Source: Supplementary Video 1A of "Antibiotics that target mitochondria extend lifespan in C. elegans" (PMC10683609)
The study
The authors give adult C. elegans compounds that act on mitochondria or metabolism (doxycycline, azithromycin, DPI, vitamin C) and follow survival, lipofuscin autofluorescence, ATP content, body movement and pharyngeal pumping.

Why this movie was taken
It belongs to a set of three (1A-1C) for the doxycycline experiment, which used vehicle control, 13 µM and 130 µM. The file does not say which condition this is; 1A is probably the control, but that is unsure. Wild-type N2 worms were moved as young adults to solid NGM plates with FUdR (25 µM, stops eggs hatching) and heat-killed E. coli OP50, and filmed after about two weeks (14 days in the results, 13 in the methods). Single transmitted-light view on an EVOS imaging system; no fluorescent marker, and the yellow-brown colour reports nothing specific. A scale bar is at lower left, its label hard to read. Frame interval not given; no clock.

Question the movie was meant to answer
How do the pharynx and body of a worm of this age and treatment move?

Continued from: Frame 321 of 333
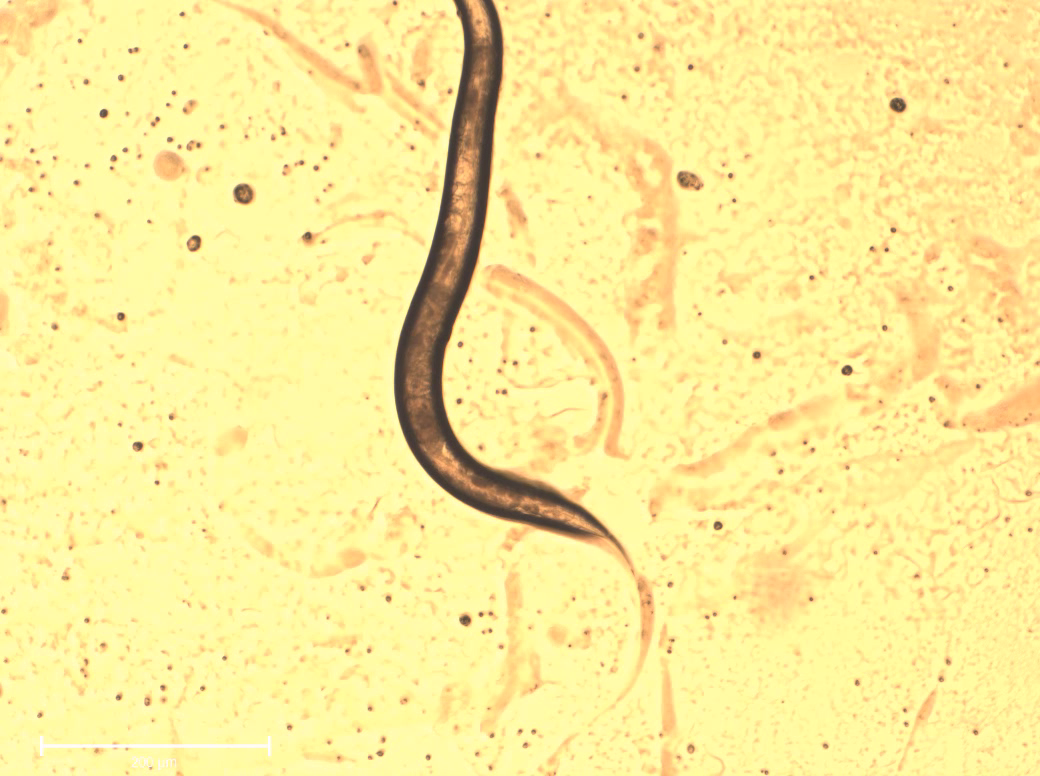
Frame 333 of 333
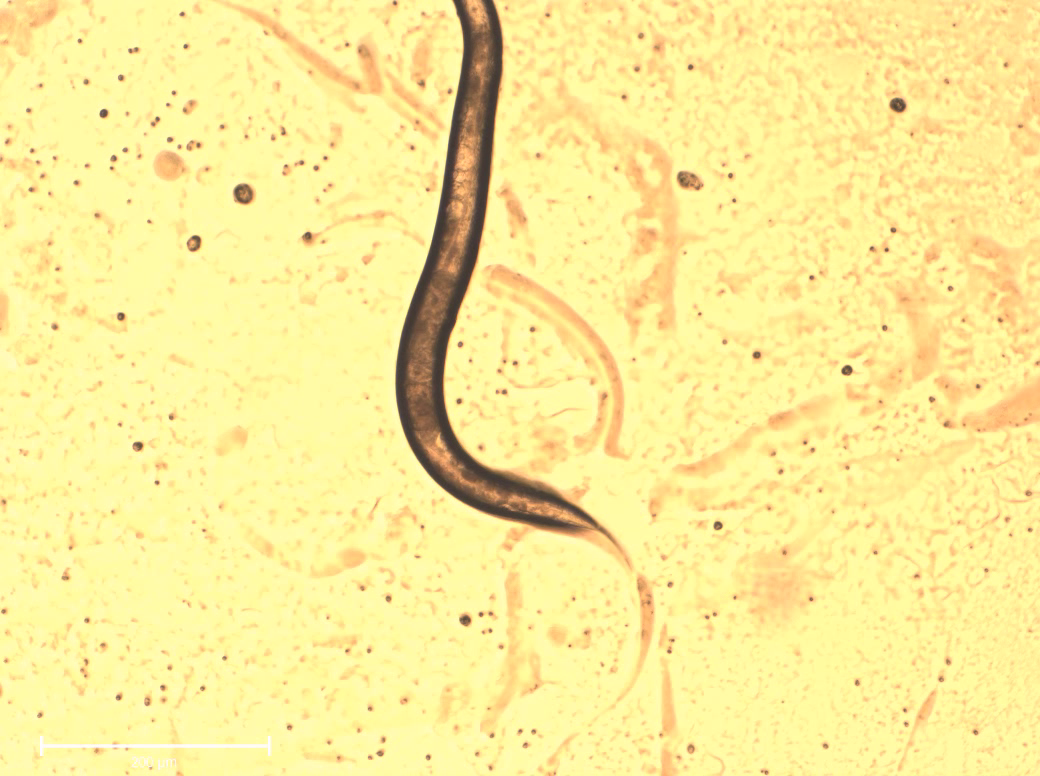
The worm is still crawling forward at the last frame, at its recovered faster pace, so its forward motor program is running when the movie ends. The probable vulva, the mid-body light-dark transition and the tail base each advance by about 1.7% of body length in only 12 frames, around 11 µm by the 200 µm scale bar, with no clear pause or reversal.

The ventral mid-body bend moves little on the agar as the vulva moves farther out of it, and the dorsal neck bend now lies at the end of the pharynx. Body wall muscles are therefore probably still handing contraction tailward, with little slip. The fine tail tip has pulled clear of the pale strip, which stays behind as a trace on the agar.

Overall, this old worm retains coordinated crawling and can bend its head both ways, but whether its changes of pace reflect age, treatment or behavioural state is unresolved. Pharyngeal pumping remains unanswered, with the head out of view.

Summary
This old *C. elegans* crawls by passing alternating dorsal and ventral muscle contractions tailward along a pressurised body. In other work, B-type motor neurons couple bending from front to back (PMC8560089), while head motor neurons such as SMD bend the head and RME limit its depth (PMC4854516). From frames 1 to 42 the neck opens and the nose swings forward while the whole body already crawls. The pace then slows, and the head relaxes and makes a deep, probably ventral turn, with a surge of crawling at about frames 133–157. The trunk almost stops at about frames 160–200 as the head slowly unbends. Crawling resumes as the head swings to the other side, and roughly doubles in pace after frame 295; the nose is out of view from about frame 235. In total, the boundary behind the pharynx, the mid-body light-dark transition and the tail base move forward by roughly a quarter of body length, without visible reversal. The matching progress shows thrust with little slip.

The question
The movie answers it partly. The body moves forward coherently but unevenly: frames 1, 84, 169, 295 and 333 show internal landmarks and the tail advancing together along the worm's own curve, with one trunk lull and a final speeding up. Frames 84–235 show head bending to both sides. Neuromuscular coordination therefore persists at about two weeks. True speed cannot be given without a frame interval, and age, treatment and behavioural state cannot be separated from one worm of uncertain condition. Pharyngeal movement is not answered at all: the grinder is never resolved, and the nose later leaves the field. This does not mean that the pharynx had stopped.

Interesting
1. Bends made by the head fade as they pass back. The dorsal neck bend of frame 1 loses about four fifths of its curvature by frame 333, and the deep ventral head bend of frame 169 nearly vanishes, yet the head forms a new bend as deep as the first at the end. Only the ventral mid-body bend stays deep. The cause is unsure: weak relay from head to trunk, weak muscle or a straighter heading. Curvature tracking over many cycles, with motor neuron and muscle calcium imaging, could tell.
2. A dark zone from just in front of the probable vulva to about two thirds of body length travels with the body. It contains boxy compartments, divided by crosswise borders, some with a darker centre, so it is probably a uterus or gonad holding oocytes or unlaid eggs. In other work, unfertilised oocytes swell into uterine masses with age (PMC5998035). Overlapping intestine is not excluded. DIC and DNA staining, with and without FUdR, would distinguish these.
3. By the 200 µm bar, the worm is only about 0.67 mm long, small for an old adult, and the worms of videos 1B and 1C look no longer by the same bar. Yet the head region up to the pale-to-dark boundary, probably the pharynx's end, is about 14% of body length, near adult proportion. A wrong scale setting therefore seems likelier than one stunted worm, though the group could be small. Calibrated measurements of siblings would settle it.

